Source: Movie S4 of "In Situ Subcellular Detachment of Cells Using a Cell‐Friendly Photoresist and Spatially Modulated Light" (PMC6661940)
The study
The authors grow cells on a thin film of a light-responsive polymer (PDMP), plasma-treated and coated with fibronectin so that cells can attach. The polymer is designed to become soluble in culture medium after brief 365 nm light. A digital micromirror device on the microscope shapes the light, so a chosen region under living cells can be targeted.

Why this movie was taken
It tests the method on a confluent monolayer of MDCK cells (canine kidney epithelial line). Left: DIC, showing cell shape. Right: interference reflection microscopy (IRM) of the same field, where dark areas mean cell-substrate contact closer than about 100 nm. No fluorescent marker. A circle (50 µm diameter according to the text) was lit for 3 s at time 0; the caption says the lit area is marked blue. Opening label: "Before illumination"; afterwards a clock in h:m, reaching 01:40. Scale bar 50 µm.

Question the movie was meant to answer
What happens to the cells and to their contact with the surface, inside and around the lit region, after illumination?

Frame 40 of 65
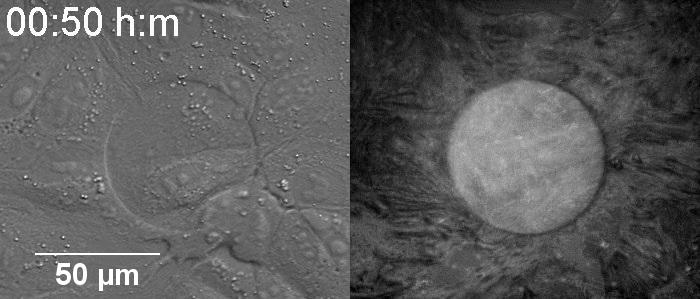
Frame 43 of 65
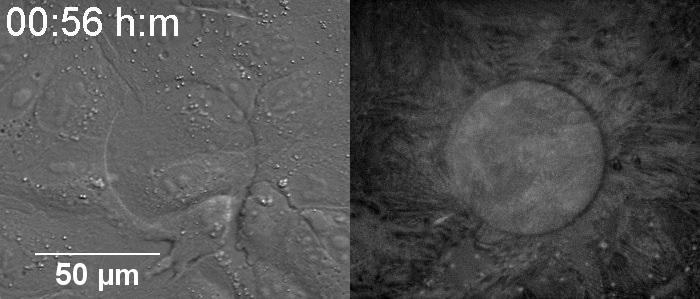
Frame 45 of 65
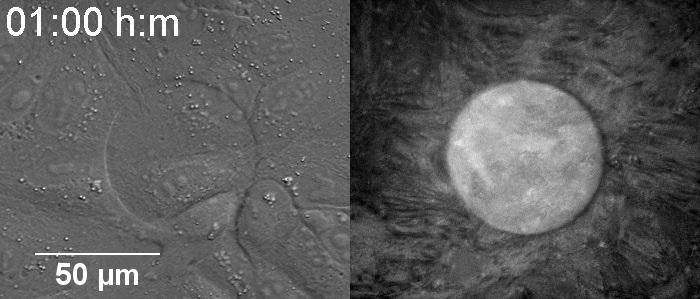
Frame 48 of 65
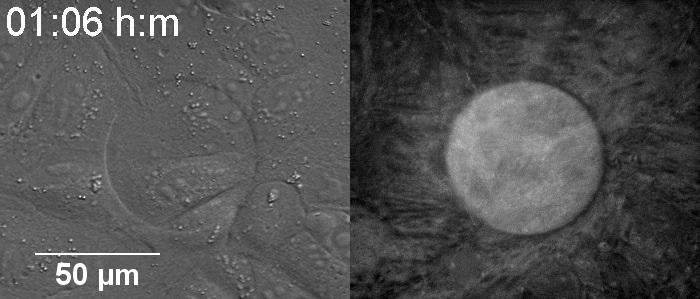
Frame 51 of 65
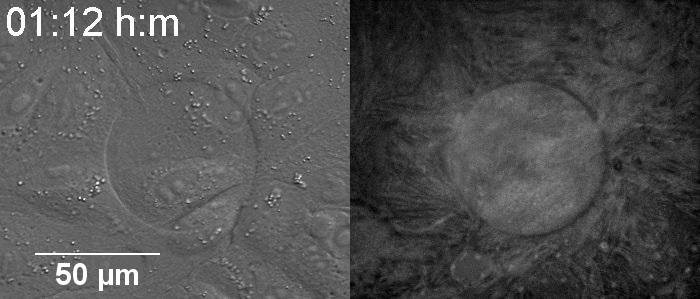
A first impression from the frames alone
Cleavage falls near the adhesion boundary, and one daughter spreads mainly over non-adhesive area. Frames: the cleft at 0:52-0:56 lies close to the rim, with one body mainly inside and one outside. Both flatten by about 1:12. The inner daughter remains as a flat lens-shaped cell beside the long cell to the end, with no contact streaks beneath its released part. Knowledge: retraction fibres and adhesion geometry can orient the spindle, and daughters normally respread on substrate adhesions. Inference: the adhesion edge or sheet tension may bias the axis, and junctional pull may suffice for respreading. This is a single division, so chance placement is likely enough.

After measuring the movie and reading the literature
Kidney cell divides across an adhesion edge
In 1 of 1 filmed cases, a kidney cell lying half on and half off a patch whose sticky coating had been removed divided and both daughters flattened, but this single event does not show that the edge set the division plane, and the inner daughter still lay about half over intact coating.

This is one cell (1 of 1), and the tests that could show a cause are missing: no second division across the rim, no spindle, junction or adhesion label, no unlit MDCK movie.

The division is real. A cell at the lower-right edge shows a round nuclear outline with a nucleolus-like bar before the light and for some minutes after; both fade between about 0:14 and 0:22. At 0:50 two separating bodies appear in one outline, and a furrow is complete by 0:56. Both daughters are flat by about 1:10 and stay so.

That the edge biased the division is not shown. The fitted rim is stable and about 62 um wide. The cleft midpoint is 1.2-2.6 um from it at 0:56, but the cleft crosses the rim at 31-40 degrees to its tangent. With circles placed at random across the same cell, a cleft this near occurs in 10-23% of placements for the traces at 0:56-1:12, and an angle this small in 33-46%. Both together occur in 5-8%, or 16-17% by 1:40. That joint figure counts against pure chance, but it is borderline, depends on hand traces and comes from an event picked because it looked striking. The mother's centre was already 3-4 um from the rim, so a central cut had to fall near it.

That the inner daughter lies mainly over the hole is overstated. By hand tracing, 54% of it is inside at 0:56 (81% if its basal tail is excluded), 60% at 1:12 and 43% at 1:40. It straddles the edge.

The lack of dark contact holds. Under the released part no pixel is darker than the attached mean in 10 of 10 frames, while the same test finds 4-30% under the daughter's outer part and about 50% in the attached ring. Faint streaks do develop across the circle, slightly stronger under the daughter in two sampled frames. Weak adhesion is not excluded.

The simplest account is an ordinary planar division in a cell that happened to straddle the edge. Junctions or the substrate under its outer half could have flattened the inner daughter; these are not separated. One rounded pair outside the circle also flattens, over about 30 min.

The paper shows this field only to 10 min and does not mention the division in the passages read. The nearest paper opened shows E-cadherin orienting MDCK divisions; adhesion geometry does so in HeLa. What remains new is one unlabelled event.

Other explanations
1. The adhesion edge orients the spindle or places the cleavage (about 10%). For: midpoint 1.2-2.6 um from the rim, joint P 0.05-0.08; adhesion geometry steers spindles in single HeLa cells. Against: axis 30-40 degrees off radial, single-measure P not small, one event.
2. Junctional pull orients the axis or drives respreading (about 15% as a contribution to respreading; overlaps the main reading). For: released MDCK cells stay suspended, presumably by junctions; E-cadherin/LGN guides MDCK division; dark contact is also sparse under the daughter's outer part, 4-30% against 50%. Against: film remains under half the daughter; no junction marker.
3. Mother's long axis sets the axis. Mother 150-163 degrees, plates 8-17 degrees, 25-47 degrees apart; aspect ratio 1.3-1.5. Weak.
4. Two neighbours pulling apart, not a division (about 3%). Against: one outline with one nucleus, then two bodies and a furrow.
5. Light-triggered change. Cleavage comes 50 min later and looks normal; no unlit MDCK control, so untested.

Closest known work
Nearest: PMC5216124 (passages read): E-cadherin/LGN orients MDCK divisions, including at E-cadherin sidewalls. Same cell line and junctional cue; no acute loss of film under a dividing cell.
PMC4910015 (passages read): interphase adhesion geometry sets the spindle axis in single HeLa cells; cortex facing non-adhesive area lacks Gai1.
PMC7614879 (passages read): daughters respread along retraction fibres into the mother's footprint; loss of substrate adhesion in mitosis mimics Ras effects on division orientation.
PMC4949487 (passages read): focal adhesions and cell-cell contacts shape the furrow in HeLa and MDCK.
PMC13691091 (passages read): low-density MDCK divide along the long axis, dense ones along principal stress.
PMC10165398: listed only, not opened.
Left as new: one MDCK division across a freshly made non-adhesive edge. Searches gave no direct match, in titles and abstracts only.

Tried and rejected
Rim drift as the cause of the cleft-rim match: rim fit stable. Absolute IRM brightness: swings frame to frame, ratios used. Phase-correlation drift was dominated by cell motion, not used. Cleft parallel to the rim: rejected, 31-40 degrees off. Inner daughter mostly over the hole: not robust to tracing. Null repeated with 2 mother traces and 4 cleft traces: conclusions on single measures hold, joint value borderline. S3 and S5 as replicates: no usable division.

